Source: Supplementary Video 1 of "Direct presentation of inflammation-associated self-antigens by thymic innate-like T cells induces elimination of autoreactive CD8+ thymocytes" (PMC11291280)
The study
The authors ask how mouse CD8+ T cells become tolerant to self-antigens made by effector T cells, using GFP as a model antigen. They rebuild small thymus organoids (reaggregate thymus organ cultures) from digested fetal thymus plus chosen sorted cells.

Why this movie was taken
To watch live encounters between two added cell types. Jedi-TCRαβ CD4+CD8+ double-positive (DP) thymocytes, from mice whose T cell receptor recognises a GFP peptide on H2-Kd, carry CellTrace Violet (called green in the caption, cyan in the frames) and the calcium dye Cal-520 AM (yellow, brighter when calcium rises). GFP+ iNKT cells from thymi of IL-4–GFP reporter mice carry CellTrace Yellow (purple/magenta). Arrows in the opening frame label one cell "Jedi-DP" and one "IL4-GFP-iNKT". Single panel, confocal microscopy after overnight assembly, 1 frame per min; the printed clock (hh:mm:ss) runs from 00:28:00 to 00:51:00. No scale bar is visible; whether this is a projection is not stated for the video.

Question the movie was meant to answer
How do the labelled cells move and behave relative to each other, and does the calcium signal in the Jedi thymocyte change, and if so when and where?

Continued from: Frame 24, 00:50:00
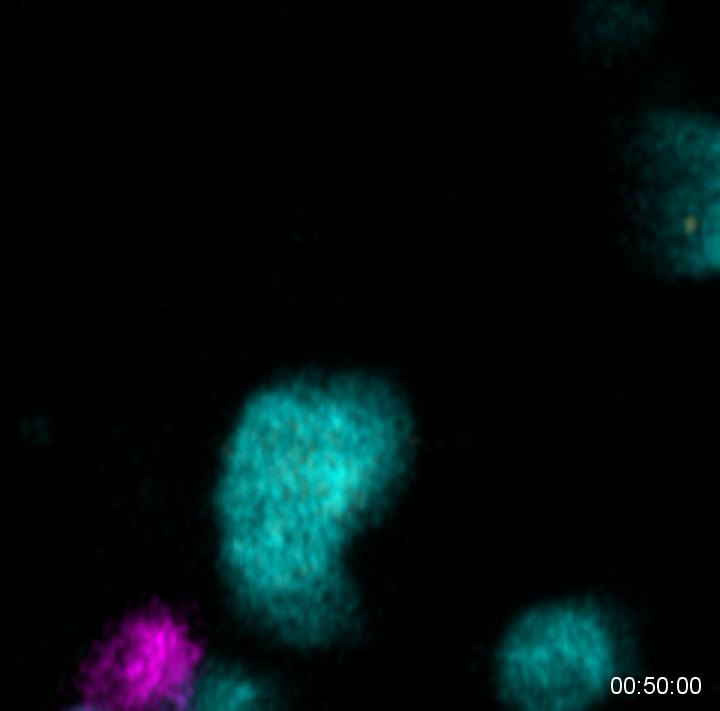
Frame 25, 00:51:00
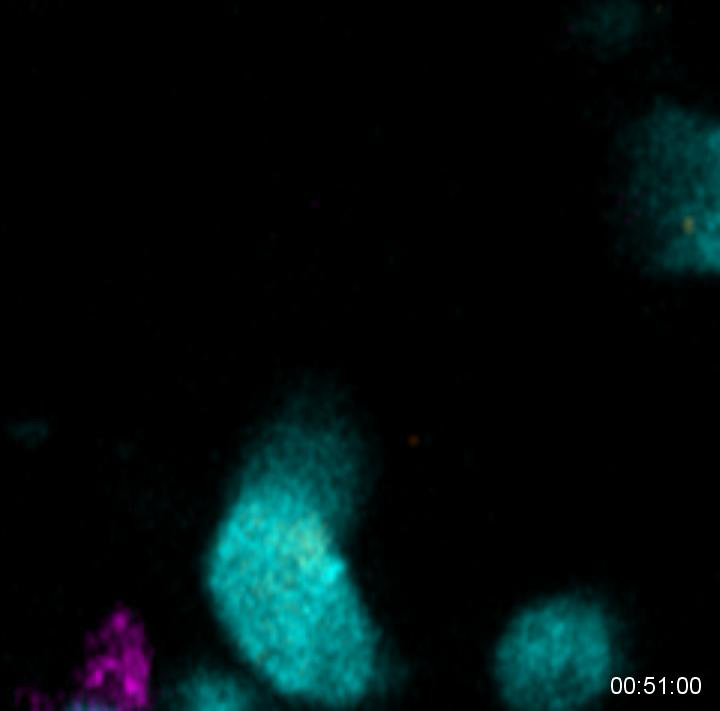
The Jedi thymocyte keeps crawling, but no longer toward its partner, so independent migration fits better than following. Its bright body advanced about another half cell width toward the lower Violet-labelled cell, leaving a dim, tapered extension behind, probably a trailing rear, though part may lie out of focus. Actin-driven advance with myosin contraction at the back would give this shape. The iNKT cell narrows and slips further out of view, and the gap between them widens.

Cal-520 has gathered into a weak, pale patch near the rear of the thymocyte's body, but averaged over the cell it is no higher than at 50:00. The patch overlaps strong CellTrace Violet, so dye in organelles, a thicker region or a small local calcium rise could explain it; a new cell-wide pulse does not. No iNKT contact is visible here.

Overall, both clear calcium rises peaked during close iNKT association and faded within minutes, although the first began before contact was visible. It fell while the cells were still together; the second fell as the iNKT cell withdrew. This fits repeated, limited receptor signalling by a thymocyte that keeps moving, but peptide specificity and later tolerance remain untested here.

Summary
A Jedi DP thymocyte and an IL-4–GFP iNKT cell meet, signal and part within 23 minutes. The iNKT cell probably presents the GFP peptide on its own H2-Kd; receptor triggering would then release ER calcium and open Orai channels, raising Cal-520 fluorescence. At 28:00 the thymocyte is dark and separate. Cal-520 is already raised at 29:00, before contact is visible, and peaks at 30:00 in a thymocyte pressed against the iNKT cell. Judged against CellTrace Violet, it then drops to a plateau through about 35:00 while the cells crawl over each other, as in a mobile synapse. It halves by 36:00 and nears bystander level by 37:00–39:00 with the cells still touching. Their bodies part at 40:00–41:00, with faint margins still meeting, and touch lightly at 42:00. They flatten together at 43:00, and calcium rises again at 44:00. The iNKT body pulls away at 45:00 on a thin tether that has withdrawn by 48:00, and calcium falls to rest by 47:00. The thymocyte then migrates independently, with only a weak, local patch of Cal-520 at 51:00. Adhesion, motility and calcium pumps probably shape these episodes.

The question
Partly answered. The cells form a mobile, repeated contact, and Jedi calcium clearly changes: a first episode at about 29:00–36:00, brightest at 30:00, and a second at 44:00–46:00. Both peaks accompany broad iNKT contact, while bystander thymocytes stay dark. Calcium is low during the narrow contact at 39:00 and after separation at 48:00. The signal fills the cytosol, including the part over the iNKT cell, so where it starts cannot be located. The rise at 29:00 before visible contact and the uncertain identity of the arrowed thymocyte leave the trigger unproven. In a companion recording, a Jedi thymocyte touched a wild-type iNKT cell for several minutes with no Cal-520 rise. That supports a need for GFP, but another Jedi cell in that field carried Cal-520 with no visible partner, and single pairs cannot establish peptide specificity. Tolerance is not tested.

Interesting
1. Calcium fades before the first contact ends (37:00–39:00). Receptor signalling may be damped while adhesion persists. I am fairly confident of the order, less so of the cause. In thymic slices, cognate peptide makes thymocytes arrest as calcium rises [PMC3660248], whereas this thymocyte keeps moving, which may indicate limited engagement. Faster volumetric imaging with a ratiometric calcium sensor and a proximal receptor-signalling reporter, with and without LFA-1 blockade, would test it.

2. Light or narrow touches stay quiet (39:00, 42:00), whereas a firm, flattened contact at 43:00 precedes the second rise. Contact area may set whether enough receptors engage; contact without activation is also known for thymocytes and other thymic presenting cells [PMC6525199]. Confidence is moderate to low, with only one renewed rise. Measuring contact area in 3D across many pairs, using GFP-negative iNKT cells and H2-Kd-deficient iNKT cells, would separate area from antigen.

3. The departing iNKT cell leaves a tether across the thymocyte. This suggests strong adhesion and perhaps membrane transfer. The tether is clear, but transfer is doubtful: the bright spot at 45:00 lies in the tether at 46:00, and none remains on the thymocyte at 48:00. Membrane-tagged iNKT cells, followed by sorting thymocytes to look for acquired membrane, would test it.

